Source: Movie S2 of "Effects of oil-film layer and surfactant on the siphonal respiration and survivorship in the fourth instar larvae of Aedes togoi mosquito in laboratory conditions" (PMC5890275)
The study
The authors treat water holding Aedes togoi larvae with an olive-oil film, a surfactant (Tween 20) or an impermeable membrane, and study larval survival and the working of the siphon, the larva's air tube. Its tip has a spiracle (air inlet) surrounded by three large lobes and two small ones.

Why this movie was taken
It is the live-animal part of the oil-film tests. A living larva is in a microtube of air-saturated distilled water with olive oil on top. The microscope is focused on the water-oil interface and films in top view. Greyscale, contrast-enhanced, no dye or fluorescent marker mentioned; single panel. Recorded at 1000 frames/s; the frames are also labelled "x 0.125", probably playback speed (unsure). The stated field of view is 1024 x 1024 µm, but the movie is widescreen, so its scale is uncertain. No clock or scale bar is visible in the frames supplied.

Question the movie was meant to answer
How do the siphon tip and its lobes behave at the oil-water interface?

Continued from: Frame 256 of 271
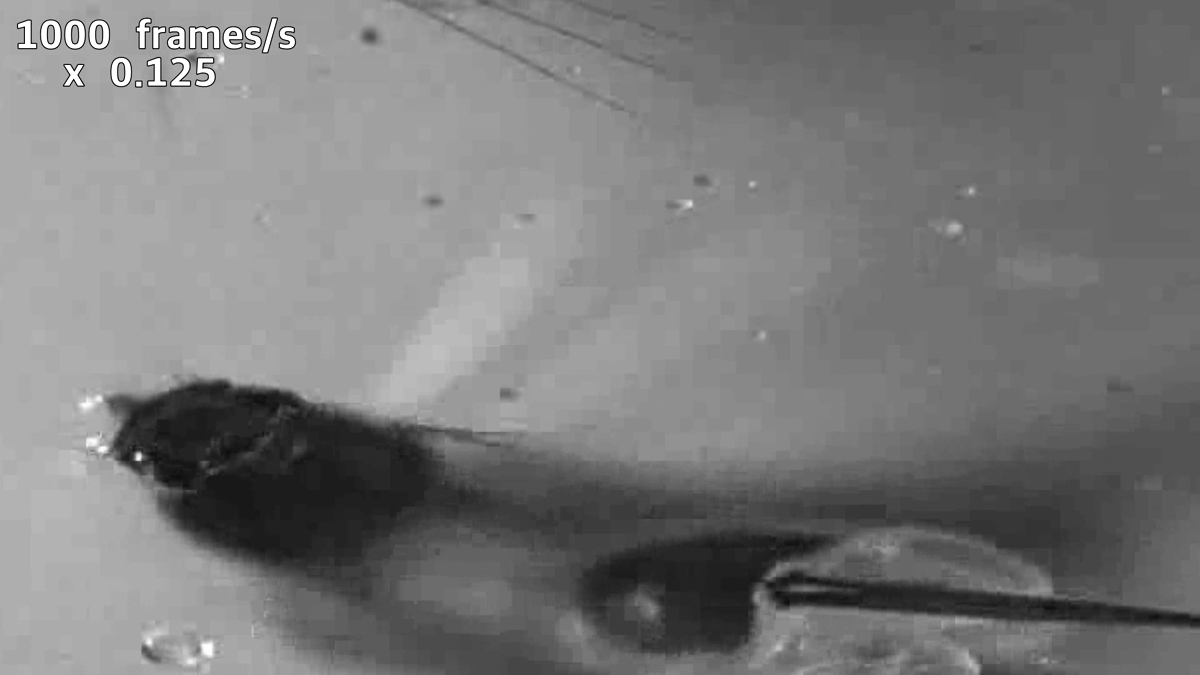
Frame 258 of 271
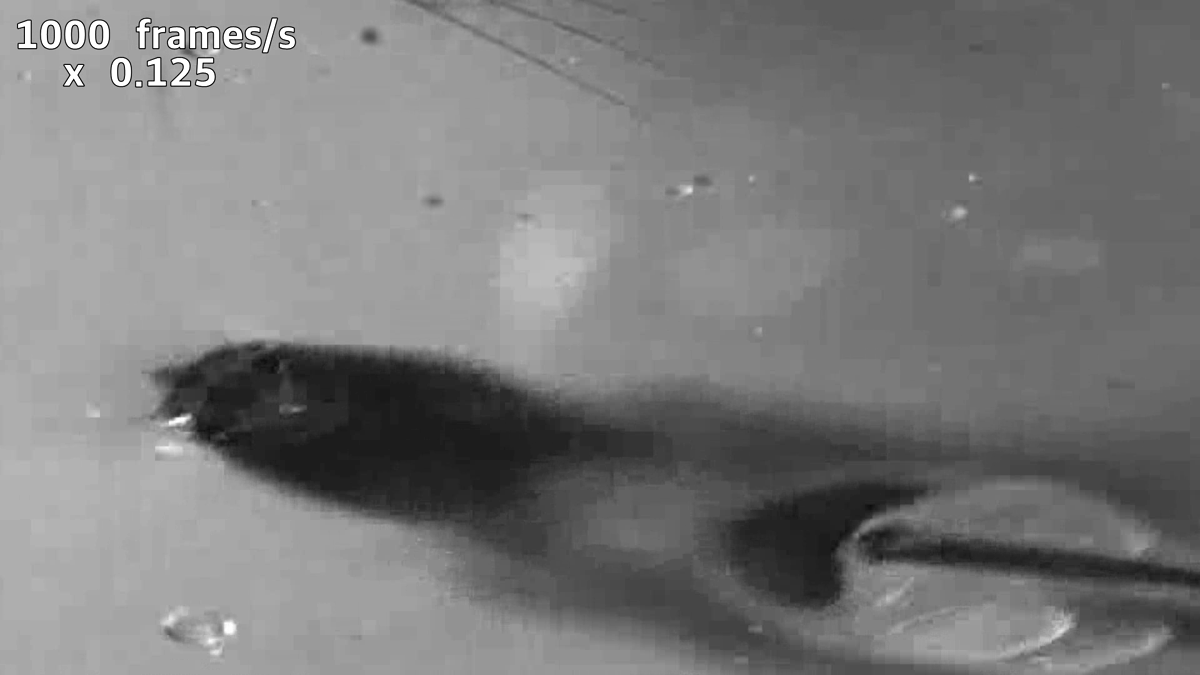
The larva is now pulling its siphon back from the interface, and the lobes are probably starting to fold, as they would before a dive. The tip's forward slide has reversed. The anal segment leads, retreating quickly while the tip at first lags, then the tip gives way and accelerates after it. That order suggests the abdomen is pulling against a weak interfacial hold that then yields, though a tip that simply pivots late would look similar.

The lobes' cup is still recognisable early in the pull, but then narrows to a frayed, pointed cap, and its bright margin breaks down to a few glints. One glint stays just ahead of the retreating tip, suggesting that contact is being lost there. Tilt and motion blur also contribute, so full closure and complete detachment remain unproven.

The siphonal tuft drops out of view, and the pale streak leaves the shaft and rounds up, as if the pulled interface is relaxing there. Oil entry is still unresolved.

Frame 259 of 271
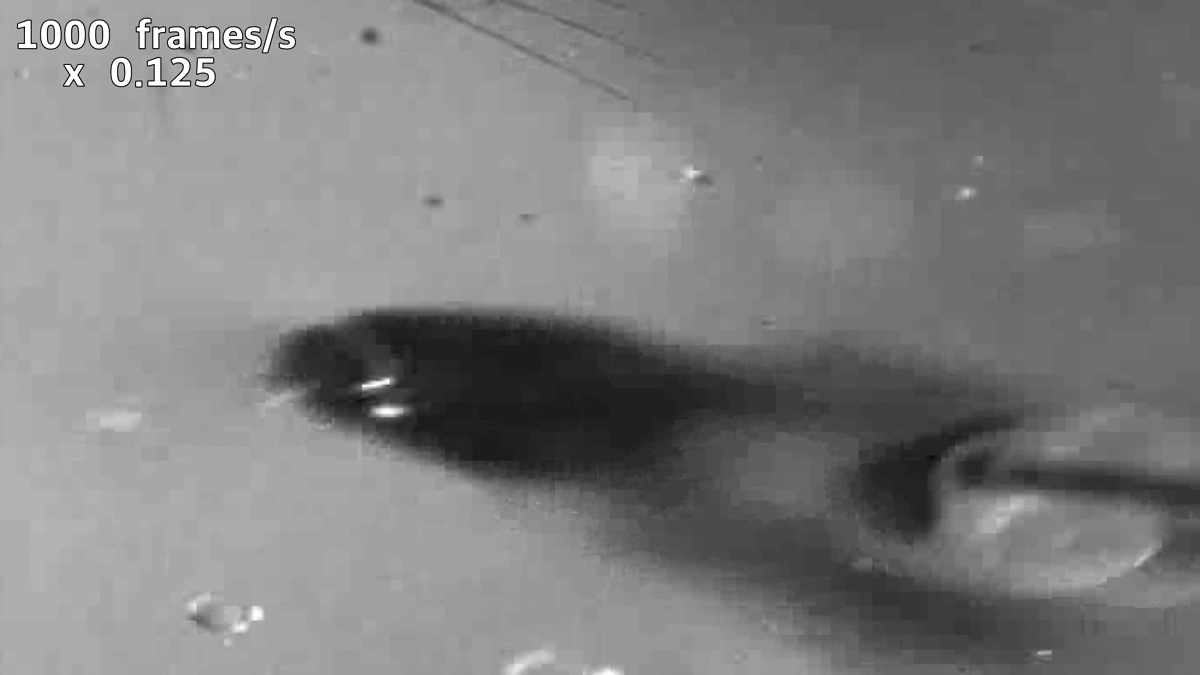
The larva is now withdrawing its whole hind end, and the siphon tip is giving way but is probably still tethered to the interface. Tip and anal segment retreat almost equally far, whereas earlier the tip lagged, so little holds it back any longer. Yet a dark shade in front of the tip deepens as the tip moves off, as expected if the interface there is being dragged into a slope. A pale glint farther ahead stays nearly where it was while the siphon leaves it behind, so part of the earlier contact has probably let go.

The frayed lobe edges give way to a blunt, smoother cap, strengthening the case for folding. In air, this species folds its lobes while they are still attached and loses contact only at the end of the dive (PMC5316934), which would fit here, but motion blur and the tip leaving focus could hide lobes that remain parted. Two sharp glints over the cap may mark a curved interface, or oil or air held between the lobes, so oil entry is still unproven.

The rounded pale patches travel along with the retreat, another sign that the moving body is still disturbing the interface.

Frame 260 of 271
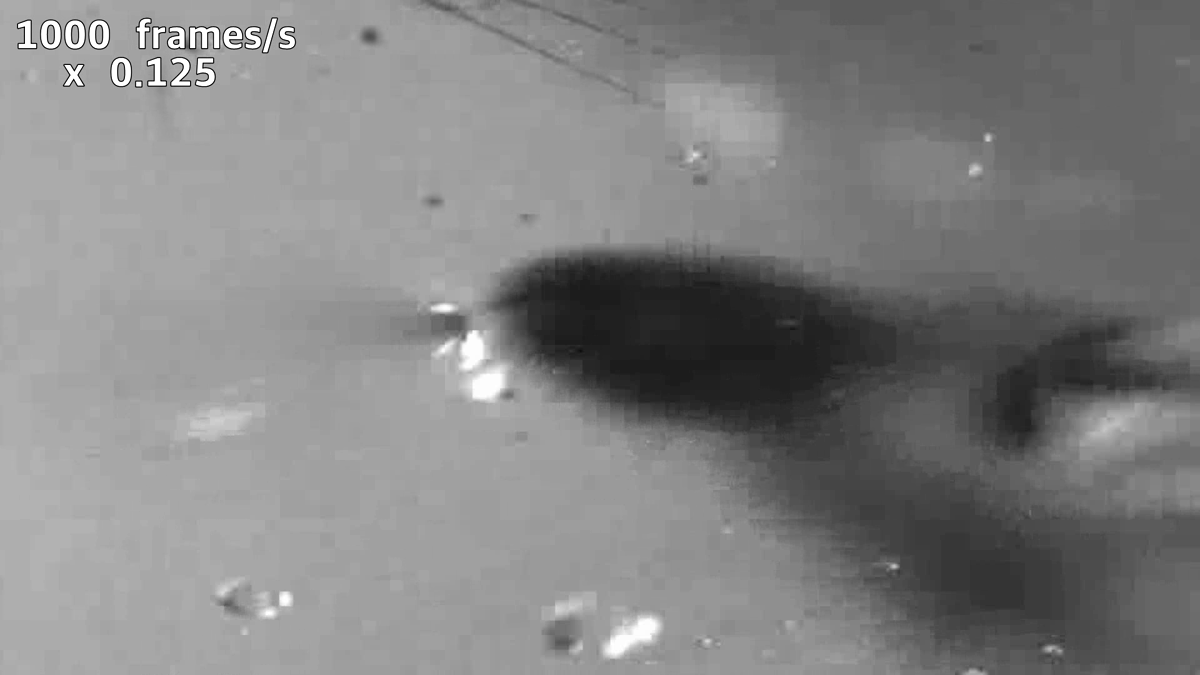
The larva is plunging its siphon down and away from the interface, and the last liquid contact at the tip is probably breaking now. The tip retreats about twice as far as the saddle and the shaft blurs, fitting a tube that tips downward out of focus while the abdomen pulls it.

The bright glints on the cap have become a larger cluster just ahead of the tip. They moved after it but only about half as far, so they are probably not fixed to the cuticle. A dark, tapering streak trails beyond them and is deeper than the shade seen before. Together these suit a stretched meniscus or liquid bridge, though small shed droplets could also glint there. The older pale glint and nearby droplets also shift toward the retreating siphon, as if the interface is being drawn along.

The smooth, blunt tip fits folded lobes, but blur could hide parted ones, and whether any oil stays in the spiracle cannot be seen.

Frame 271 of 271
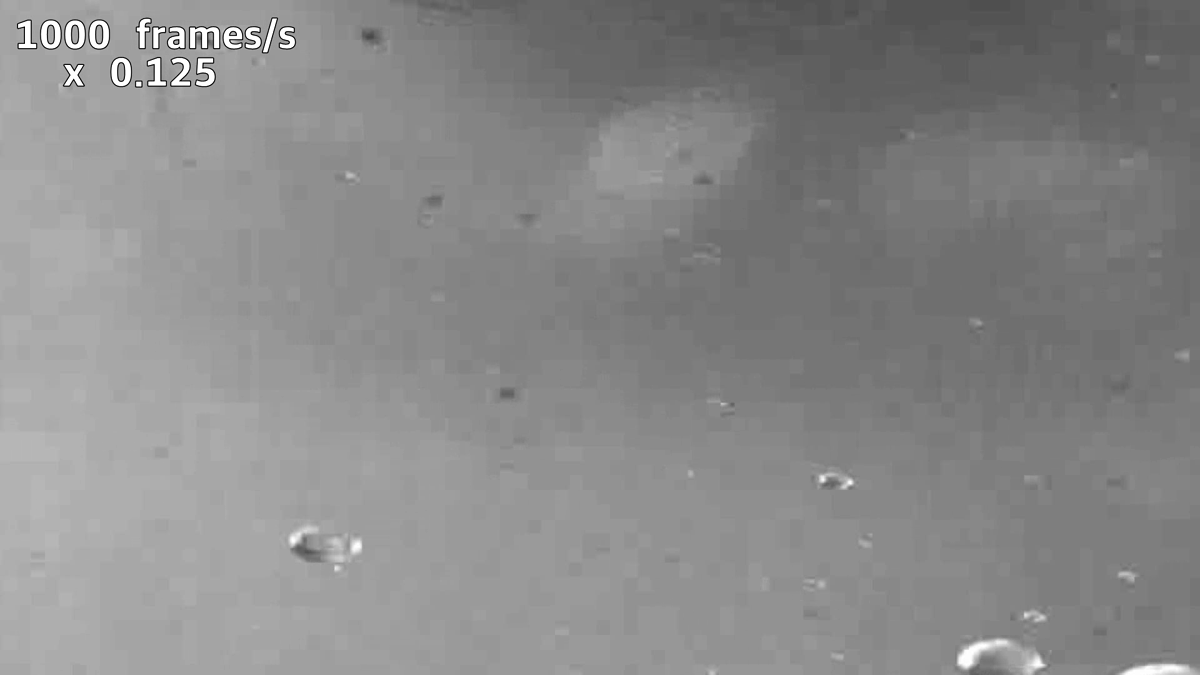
The larva dives clear of the interface, completing its detachment. The siphon first rounds up into a blurred disc, as a tube pointing nearly along the line of sight and sinking out of focus would look, then slips out of view. The broad shadow of the hind body thins but is still there when this visit's footage ends. The retreat is fastest at the start, fitting a strong abdominal stroke.

The glint cluster at the tip vanishes with the first step, leaving one faint, droplet-like point that is soon gone too. That suits a snapping meniscus, perhaps with a tiny droplet shed, though the siphon could also have carried oil away. A nearby droplet or interface dimple travels after the larva and slows for a while, probably drawn along by its wake.

The last three frames do not show recovery. They cut to an undisturbed interface whose droplets sit just short of their positions in the opening frame, so they are almost certainly the moments before this visit, replayed. Interface recovery therefore cannot be judged.

Overall, the lobes parted at oil and stayed parted until withdrawal. Their final closure and any oil in the spiracle remain unseen, and the reason for leaving is unknown.

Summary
A mosquito larva breathes through its siphon, whose lobes fold over the spiracle underwater and spread at an air surface, pulled open by surface tension (PMC5316934). Here olive oil replaced air. The siphon was absent at frame 1, swung up by frame 29 and parted its lobes almost at once, mostly between frames 29 and 36. It then stayed partly open for roughly 200 frames while the hind end turned. From about frame 154 to 252 the siphon's base swung beneath a tip that was partly restrained at best, bringing the tube toward the upright breathing pose. From frame 253 the larva abruptly reversed. The tip retreated by frame 258, the lobes probably folded, and a last liquid contact probably broke around frames 260-261 before the siphon left view.

Real time is uncertain. At 1000 frames/s with every frame kept, the movie would span under 0.27 s. If the "x 0.125" label means playback speed at an ordinary 25-30 frames/s, successive frames are 4-5 ms apart and it spans roughly 1.1-1.4 s. Several early frames are repeats, and the spacing near the end looks uneven. Frames 269-271 follow a cut and appear to replay the moments before frame 1, so they show no recovery.

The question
The movie answers the question partly. It shows that the siphon tip opens at the oil-water interface: the capped tip (frame 29) splits into parted lobes (frames 30-54), which remain parted around a cleft or shallow cup (frames 88 and 218), with bright margins suggesting a curved contact line. The outer span of the lobes widens by about a quarter to two-fifths at arrival and then changes by less than a tenth to frame 252, so the rounder cup seen later is mostly tilt. Oil did not trigger immediate closure. During withdrawal the cup narrows to a pointed cap (frames 256-260), which suits folding, but tilt and blur prevent proof. The movie does not show all five lobes separately, full spreading, a clear spiracle or oil entering it.

The same laboratory's air-surface recordings of this species offer a comparison: lobes spread into a triangle over about 105 ms, the spiracle visibly opens, and in a dive of about 15 ms the lobes fold while still attached (PMC5316934). The early opening and late detachment here resemble that, while the clear triangle and open spiracle are missing. With one visit at an oblique view and an uncertain clock, that difference cannot yet be assigned to oil.

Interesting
First, the siphon's base moves farther than its rim (frames 184-252), and the rim lags at the start of withdrawal (frame 258). The interface may act as a weak, sliding hinge. I am moderately confident, since tilt can mimic this. Side-view filming with force measurement, compared with air and surfactant, would test it.

Second, the interface changes in ways the lobes do not. A shade ahead of the tip builds over frames 55-90 and lifts abruptly at about frames 102-110, and the siphonal tuft lags, bunches and straightens beside changing pale patches. A contact line may slip, and the hairs may touch the interface. Confidence is low, because lighting and viscous drag could explain much of this. Mapping the interface's slope, and removing the tuft, would help.

Third, a dark slope deepens ahead of the retreating tip (frames 258-260) and glints gather there, then vanish by frame 261 apart from one faint point. This is probably a meniscus stretching and snapping, and it could leave oil on the lobes. I am moderately confident of a liquid bridge, but not of oil carry-over. Fluorescent oil, followed by imaging the tip and tracheae after one visit, would show whether brief contact delivers oil.

